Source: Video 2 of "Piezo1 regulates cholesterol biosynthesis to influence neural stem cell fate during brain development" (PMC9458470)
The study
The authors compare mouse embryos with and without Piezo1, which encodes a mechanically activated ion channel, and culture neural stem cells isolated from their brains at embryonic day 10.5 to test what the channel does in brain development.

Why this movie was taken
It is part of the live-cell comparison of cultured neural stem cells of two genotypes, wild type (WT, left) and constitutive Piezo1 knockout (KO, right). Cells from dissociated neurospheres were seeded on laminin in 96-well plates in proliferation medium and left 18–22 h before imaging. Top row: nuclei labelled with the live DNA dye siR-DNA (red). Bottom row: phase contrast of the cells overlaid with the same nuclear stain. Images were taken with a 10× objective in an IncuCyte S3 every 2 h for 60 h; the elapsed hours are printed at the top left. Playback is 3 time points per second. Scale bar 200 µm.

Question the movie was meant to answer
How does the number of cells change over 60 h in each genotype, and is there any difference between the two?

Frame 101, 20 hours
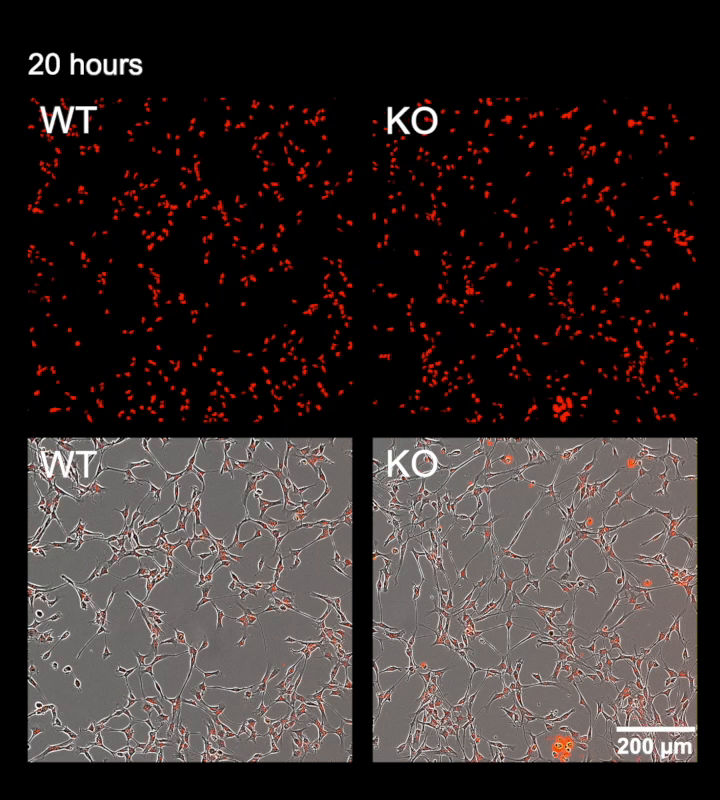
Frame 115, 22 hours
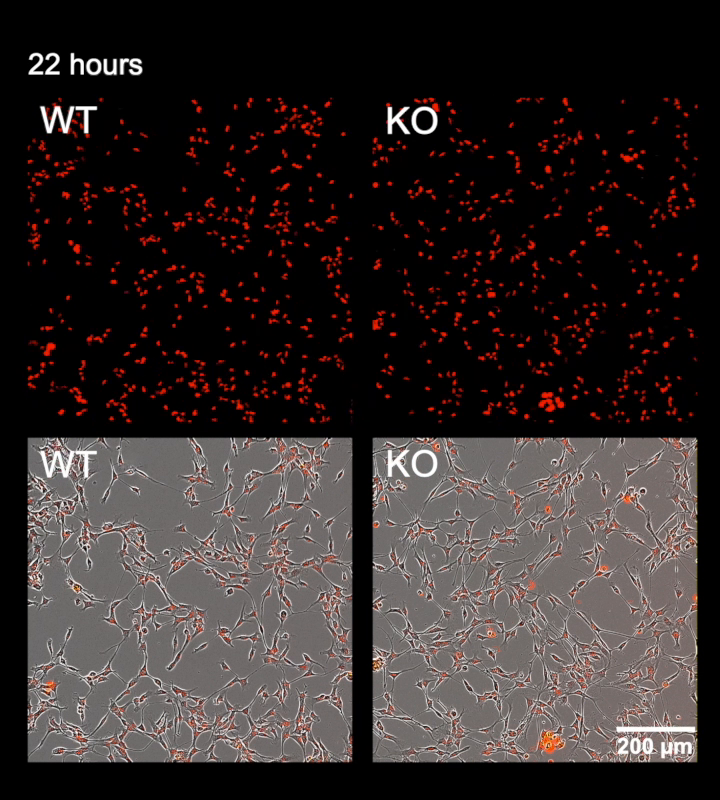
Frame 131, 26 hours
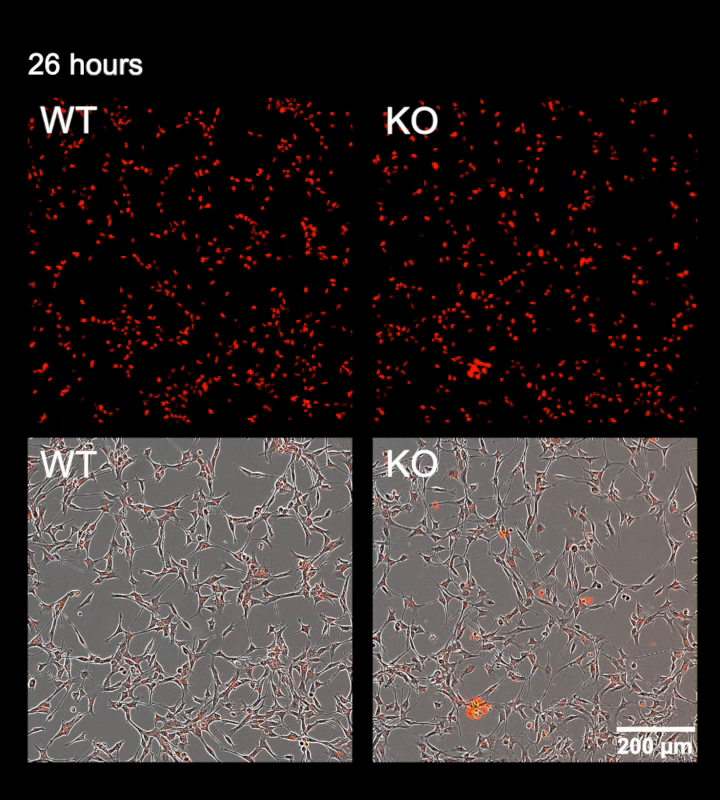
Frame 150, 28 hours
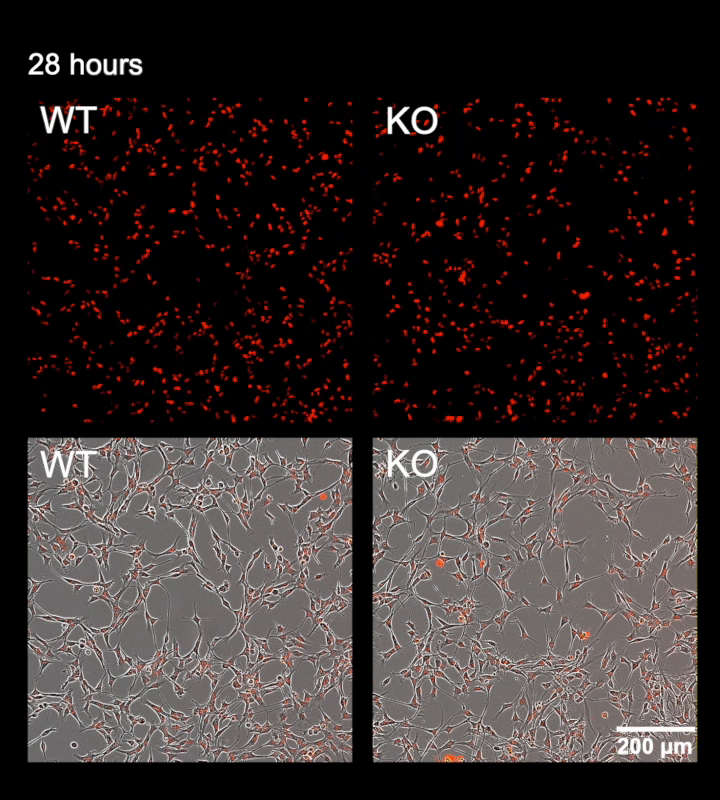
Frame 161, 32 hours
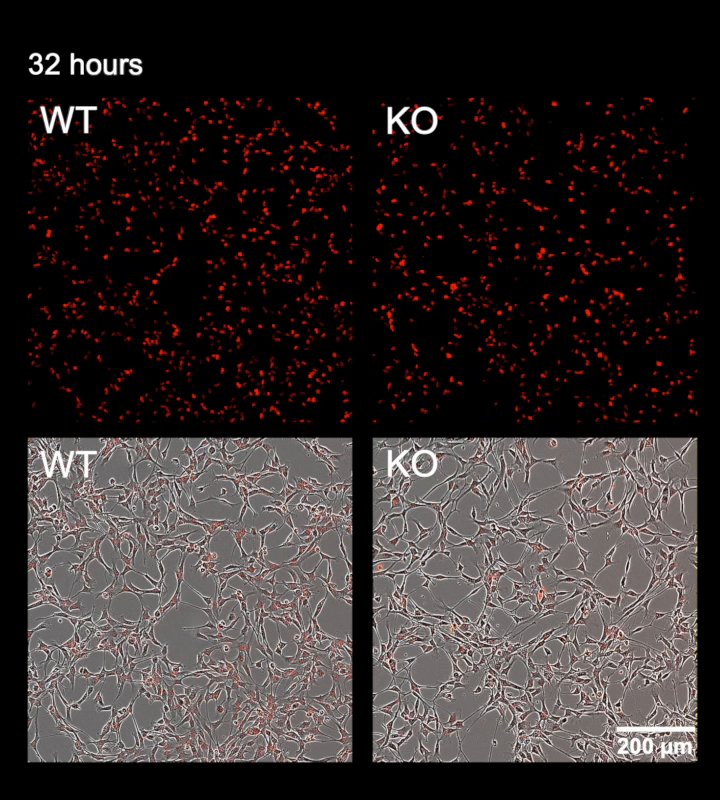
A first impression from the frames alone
KO falls behind in a limited window that starts at matched nuclear number, then grows about as fast as WT. Seen: both fields hold about 400 nuclei at 20–22 h. From 20 to 34 h WT gains about 80% and KO about 30%, while from 34 to 60 h both gain about 60–90%. Established: a constant cell-cycle defect would make the log curves diverge steadily. Inference: PIEZO1 may matter in a limited period, such as adaptation to the substrate or the onset of sustained cell-cell contact, or KO may go through a temporary wave of exit, death or emigration. Low starting density cannot explain it, because KO began ahead. Edge traffic, departure of the large KO clump and a later WT slowdown near confluence could create or shape the window.

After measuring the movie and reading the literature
Knockout cells' growth gap opens mid-movie, unreplicated
In this one pair of fields, neural stem cells lacking Piezo1 lose ground to normal cells mainly between about 16 and 34 hours, but the paper's two averaged data sets place the loss at different times, so a limited period in which the channel is needed is not shown.

One WT field and one KO field were counted. The tests that the biological claim needs, per-embryo growth curves, EdU, a death marker and varied density or dye timing, cannot be run on this movie. Of two published averages that can stand in for replicates, one shows a weak form of the pattern and one shows the reverse.

In these two fields the observation is correct. KO begins ahead (251 nuclei against 205), the fields meet at 20-22 h, and by 34 h WT has 759 and KO 541. From 20 to 34 h WT doubles every 15 h and KO every 37 h; afterwards the rates are close. The difference is largest in this period in 12 of 12 detector settings, and 16 of 16 KO tiles grow less than the median WT tile. Phase texture agrees and nuclear brightness is equal, so it is not an undercount of dim KO nuclei. The exact limits are softer: 7 of 12 settings place the window near 16-34 h, while 5 stricter ones place the breaks at 38 and 46-48 h, because nuclei dim with time.

The averages do not support a fixed window. In Fig. 3E the rate difference over 20-34 h is a third of the movie's, and about half of it persists to 60 h. In the untreated controls of Fig. S5A, KO keeps pace over 20-34 h and falls behind afterwards. Both reach a ratio of 0.73 at 60 h. The deficit is therefore shared and its timing is not. These numbers are read from figures, but reading error is small beside the reversal.

What set the timing in this pair is untested. Sampling within the fields is too small to explain it, which leaves variation between fields, wells, cultures or embryos; KO cultures range from about 3.3-fold to 9-fold at 60 h. The WT slowdown as its field fills contributes to the later equality. A fall in total nuclear signal in KO hints at cells leaving or dying, but dye fading and saturation limit this. My mitosis proxy showed no KO deficit and was too insensitive to use. The dye itself can slow human cells.

The source already reports and plots the slower KO growth and gives one doubling time per genotype. What remains is a small point: the difference in rate is not constant, and its timing needs per-embryo curves.

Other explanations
1. A true limited period of PIEZO1 need, about 0.1. For: two-knot fit in 7 of 12 settings, tile bootstrap, early bias in Fig. 3E. Against: reversed timing in Fig. S5A, gap still widening after 34 h in Fig. 3E, 5 of 12 settings with other knots.

2. Density-dependent deficit, about 0.1. For: at 400-700 nuclei WT grows 0.066 and KO 0.031; at 800-1200, 0.036 and 0.033. Against: in Fig. S5A the gap grows late, at high density.

3. KO nuclei leaving the field or dying in a wave, about 0.1. For: total red outside large clumps fell from 140 to 106 in KO over 20-34 h while WT went from 142 to 152, with equal dimming per nucleus. Against or limiting: display saturation, dye may fade with time rather than division, and WT total rises late; the deficit is in all tiles. Not tested directly.

4. Dye or plating lag with different recovery, about 0.05. siR-Hoechst at 0.25 µM lowered mitotic entry in RPE1 cells; the added medium here held 250 nM. Both genotypes start slowly. No dye-free control seen.

5. Selective undercount of dim KO nuclei: disfavoured for 20-34 h by equal brightness and phase texture, not excluded for the late slopes.

6. KO clump: rejected. Low KO starting density: rejected, KO starts ahead.

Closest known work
Nearest, opened: PMC9458470 (the source; passages and figures). Same assay, same overall KO deficit and the same time course plotted. What is left as new is only that the rate difference is not constant, and the two published averages disagree on when it is largest.

PMC5962532 (opened): siR-Hoechst delays or lowers mitotic entry in RPE1 cells at 0.25 µM and above; relevant to a slow start, no Piezo1.

PMC12074584 (opened in passages): rat hippocampal neural stem cells; stretch with or without the inhibitor GsMTx4 did not change EdU-positive number at 24 h; adult cells, no knockout.

PMC10530101 (opened in passages): Piezo1 links stretch to EGFR-ERK signalling; possible mechanism, no neural stem cell growth curve in the passages read.

PMC10509460 and PMC9179342 (not opened, search abstracts only): siR-DNA light-dependent damage; density and contact in human neural progenitors.

No paper on a time-limited growth deficit in Piezo1-null neural stem cells appeared in eight searches.

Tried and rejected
Rounded phase-bright cells as a mitosis proxy: missed many obvious round cells and lost yield with crowding, so the similar WT and KO indices (1.6% and 1.4% at 20-34 h) are not evidence either way, though taken at face value they do not show a KO mitotic deficit. Total red signal: kept only as a hint. Clump departure, low starting density and selective dimming: rejected for the 20-34 h gap. Within-field sampling noise as the cause, which my first draft favoured: rejected by the tile bootstrap. Whether S5A's KO embryos are among those of Fig. 3E cannot be decided from the figures.

